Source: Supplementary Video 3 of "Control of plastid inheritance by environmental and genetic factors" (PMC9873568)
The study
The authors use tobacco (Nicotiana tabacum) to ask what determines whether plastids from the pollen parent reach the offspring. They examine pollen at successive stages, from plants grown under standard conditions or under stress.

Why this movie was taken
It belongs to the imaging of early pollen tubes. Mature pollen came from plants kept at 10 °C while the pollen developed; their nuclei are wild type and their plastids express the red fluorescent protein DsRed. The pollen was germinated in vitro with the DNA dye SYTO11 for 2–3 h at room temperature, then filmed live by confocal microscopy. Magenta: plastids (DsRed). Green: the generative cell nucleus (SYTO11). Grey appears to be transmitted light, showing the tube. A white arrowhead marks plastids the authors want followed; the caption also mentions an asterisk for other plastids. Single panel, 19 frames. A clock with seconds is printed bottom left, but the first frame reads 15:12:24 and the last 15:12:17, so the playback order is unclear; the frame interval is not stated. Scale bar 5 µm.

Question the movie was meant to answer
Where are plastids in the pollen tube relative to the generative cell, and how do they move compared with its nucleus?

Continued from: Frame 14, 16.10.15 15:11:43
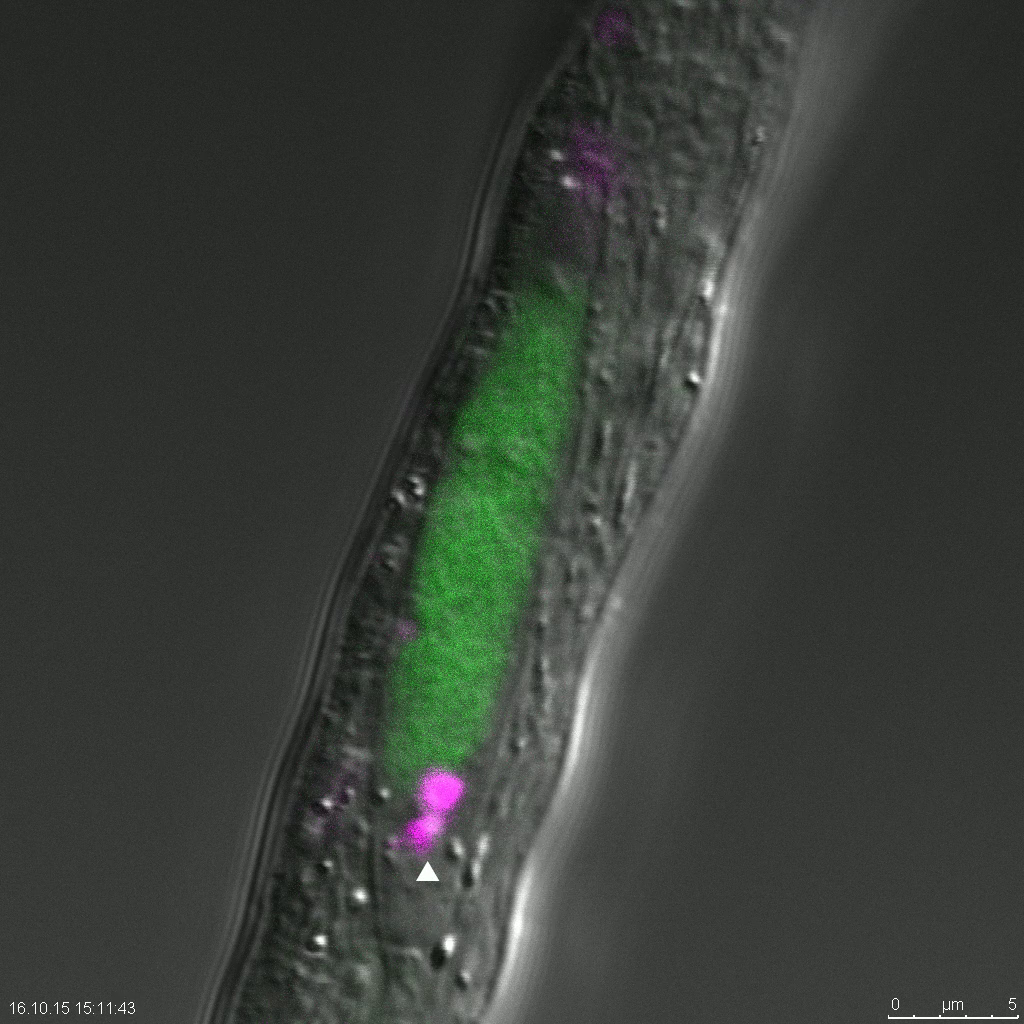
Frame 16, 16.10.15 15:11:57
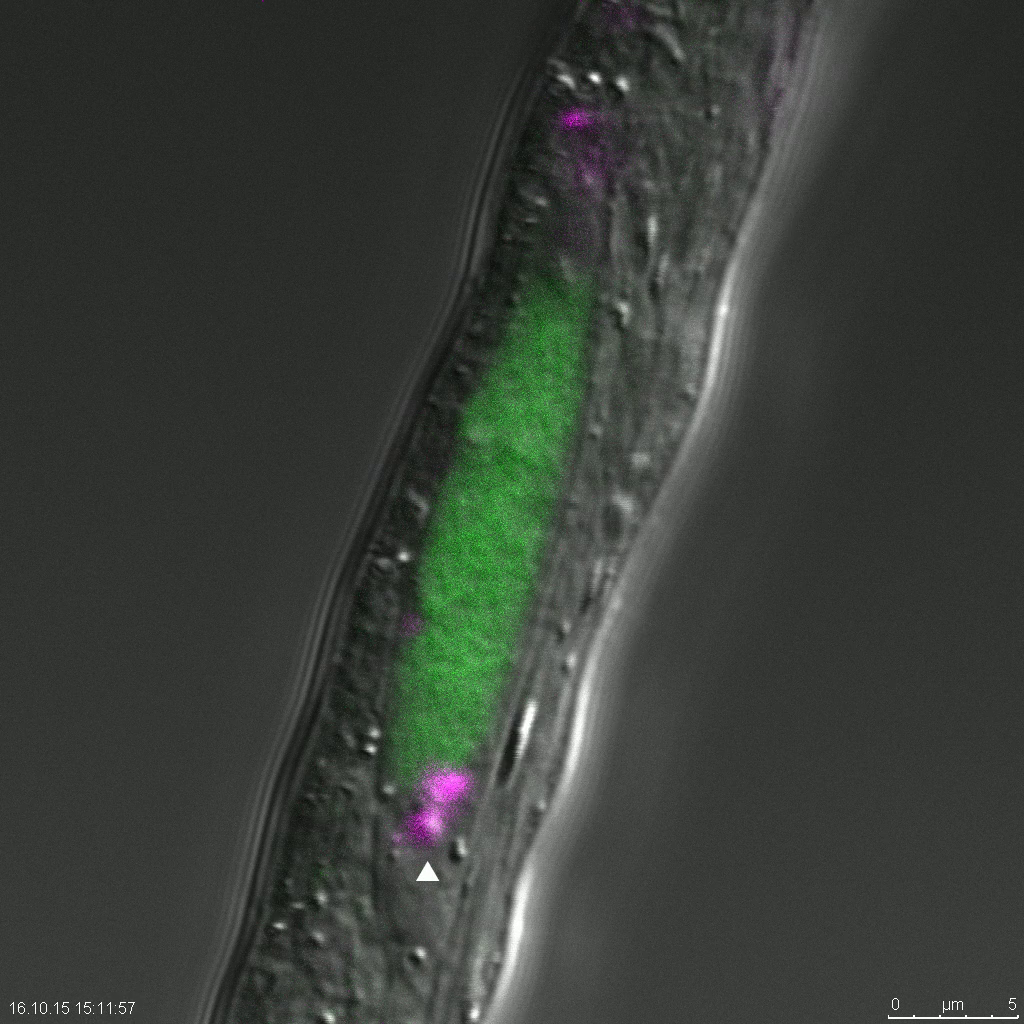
The generative nucleus and the arrowed plastids back up together again, away from the arrowed pole. Both shift about 0.3 µm within the first 7 s and then hold, so the retreat had only paused. The flank plastid, still in its notch, moves by the same amount, which restores it as a second candidate for enclosure.

Two small unlabelled granules beside the arrowed pole also stay, while most granules elsewhere are replaced. A smooth, granule-poor zone extends past the cluster between the faint lines. Together these suggest a sheltered, tapering tail of generative cytoplasm, although granules and plastids could still be anchored to its outside.

The vegetative plastid near the tube wall leaves. A faint match appears about 6 µm away beside the flank plastid 7 s later, then vanishes, consistent with actin-based transport at 0.8 µm/s if it is the same one. Beyond the opposite pole, a compact plastid comes into focus, but its route is unseen.

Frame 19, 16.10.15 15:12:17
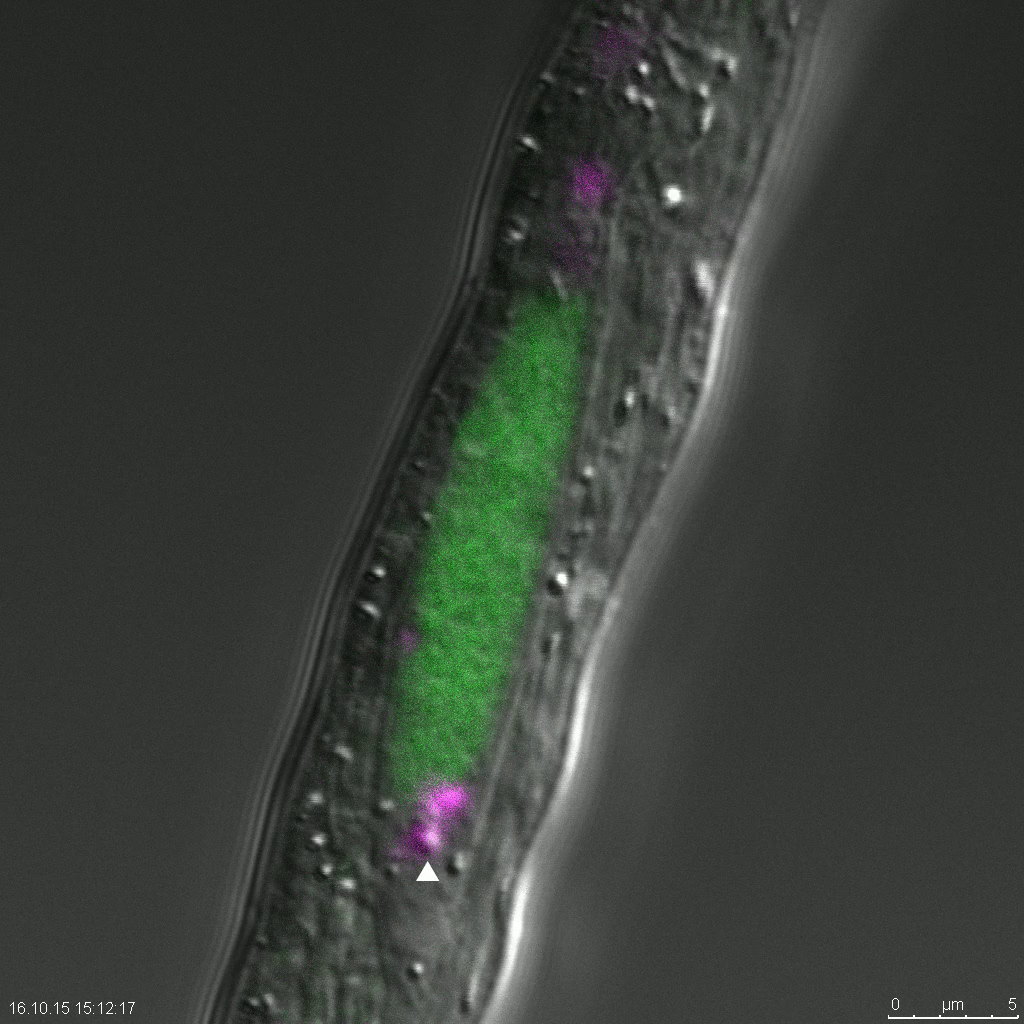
The generative cell's nucleus and the arrowed plastids reverse together a second time, now moving back toward the arrowed pole. Both shift about 0.5–0.6 µm, mostly within the first 14 s and more slowly after that, while the tube wall stays still. The flank plastid and the small granules around and beyond the cluster move by a similar amount, as if one compartment were being nudged as a whole, while vegetative granules in the side lanes are replaced.

The slow diffuse plastid beyond the opposite pole, now sharper, also moves about 0.5 µm with the nucleus, and a fainter one nearer the nucleus moves the same way. Both may lie in the other generative-cell tail, though blur limits confidence. The compact plastid farther out does the opposite: it probably moves away at about 0.4 µm/s, then slows.

Creep, retreat and return without separation make enclosure of the arrowed plastids the best reading, consistent with possible paternal transmission. Without a membrane marker, firm external attachment remains possible, and inheritance itself is not shown.

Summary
A tobacco pollen tube houses the generative cell inside its vegetative cytoplasm, so plastids there move according to which cell holds them. Read by the clock (15:10:20–15:12:24; the first frame shown is the latest), the vegetative cell carried plastids along the tube in both directions. The asterisked plastid, entering by 15:10:41, covered about 7 µm by 15:10:55. Another probably ran the opposite way around 15:11:09, paused at 15:11:15, and probably restarted by 15:11:22. Speeds of 0.5–0.8 µm/s suit myosin-driven transport on actin cables, though no cytoskeleton was labelled.

The generative nucleus stayed undivided. It crept about 1.1 µm toward the arrowed pole until about 15:11:15, backed up about 0.8 µm in two steps to 15:11:57, then advanced about 0.6 µm by 15:12:17. The arrowed plastids followed each reversal with nearly the same amplitude and stayed against its pole to 15:12:24. The generative cell was probably nudged as a unit by the streaming around it. The cluster's dimmer, more diffuse look at the end probably reflects focus or bleaching.

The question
The movie answers it partly. It clearly shows two behaviours. The arrowed plastids lie against one pole of the generative nucleus and move with it, including through reversals (15:11:36, 15:11:57, 15:12:17), whereas the asterisked plastid and others pass by (15:10:41–15:11:29). The flank plastid also keeps pace when in focus, and so does a diffuse plastid just beyond the opposite pole when it can be resolved. The best reading is that the arrowed plastids are inside the generative cell and the passing ones are vegetative.

Enclosure is not proven, because the boundary is only inferred from faint lines and a granule-poor zone, and firm external attachment would look similar. A plastid farther out beyond the opposite pole also drifts slowly for a time, but by a larger amount and on its own schedule, so slow drift alone is not a sign of enclosure. This one tube has no warm-grown counterpart. The paper's other videos show an earlier stage: the callose-walled generative cell looks empty of plastids in the standard pollen grain, whereas DsRed spots appear within the callose outline in the chilled one. That fits a chilling effect, but two grains cannot establish it. Nor does this movie show that these plastids, or their DNA, reach offspring; surviving plastids can also lose their DNA to the nuclease DPD1 as pollen matures (PMC13716928).

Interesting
The generative cell appears to rock as a unit by 0.6–1.1 µm. Streaming may push it, or a motor or link to the vegetative nucleus may pull it. I am fairly sure of the rocking and unsure of its cause. In Arabidopsis, streaming drives such oscillation while microtubules and kinesins hold the male germ unit in place (PMC11211427), and a kinesin tug-of-war has been proposed for sperm cells (PMC7921805). Low-dose latrunculin or oryzalin, with both nuclei and the generative plasma membrane labelled, could separate these: more rocking after oryzalin would point to a microtubule restraint.

The brightest candidate plastids sit together at one pole. If they stay there through division, one sperm could receive most of them, affecting which fertilisation product gets paternal plastids. The clustering is clear, but the consequence is a guess, and the diffuse plastid that tracks the nucleus beyond the other pole may also be inside, which would spread the load. Following tubes through division and counting plastids per sperm would test it.

The flank plastid lies in a shallow notch of the nuclear outline (clearest at 15:11:43). It may be squeezed into thin generative cytoplasm, attached to the nucleus, or pressed from outside. My confidence is low from one optical plane; correlative electron tomography or a nuclear-envelope marker with z-stacks would tell.

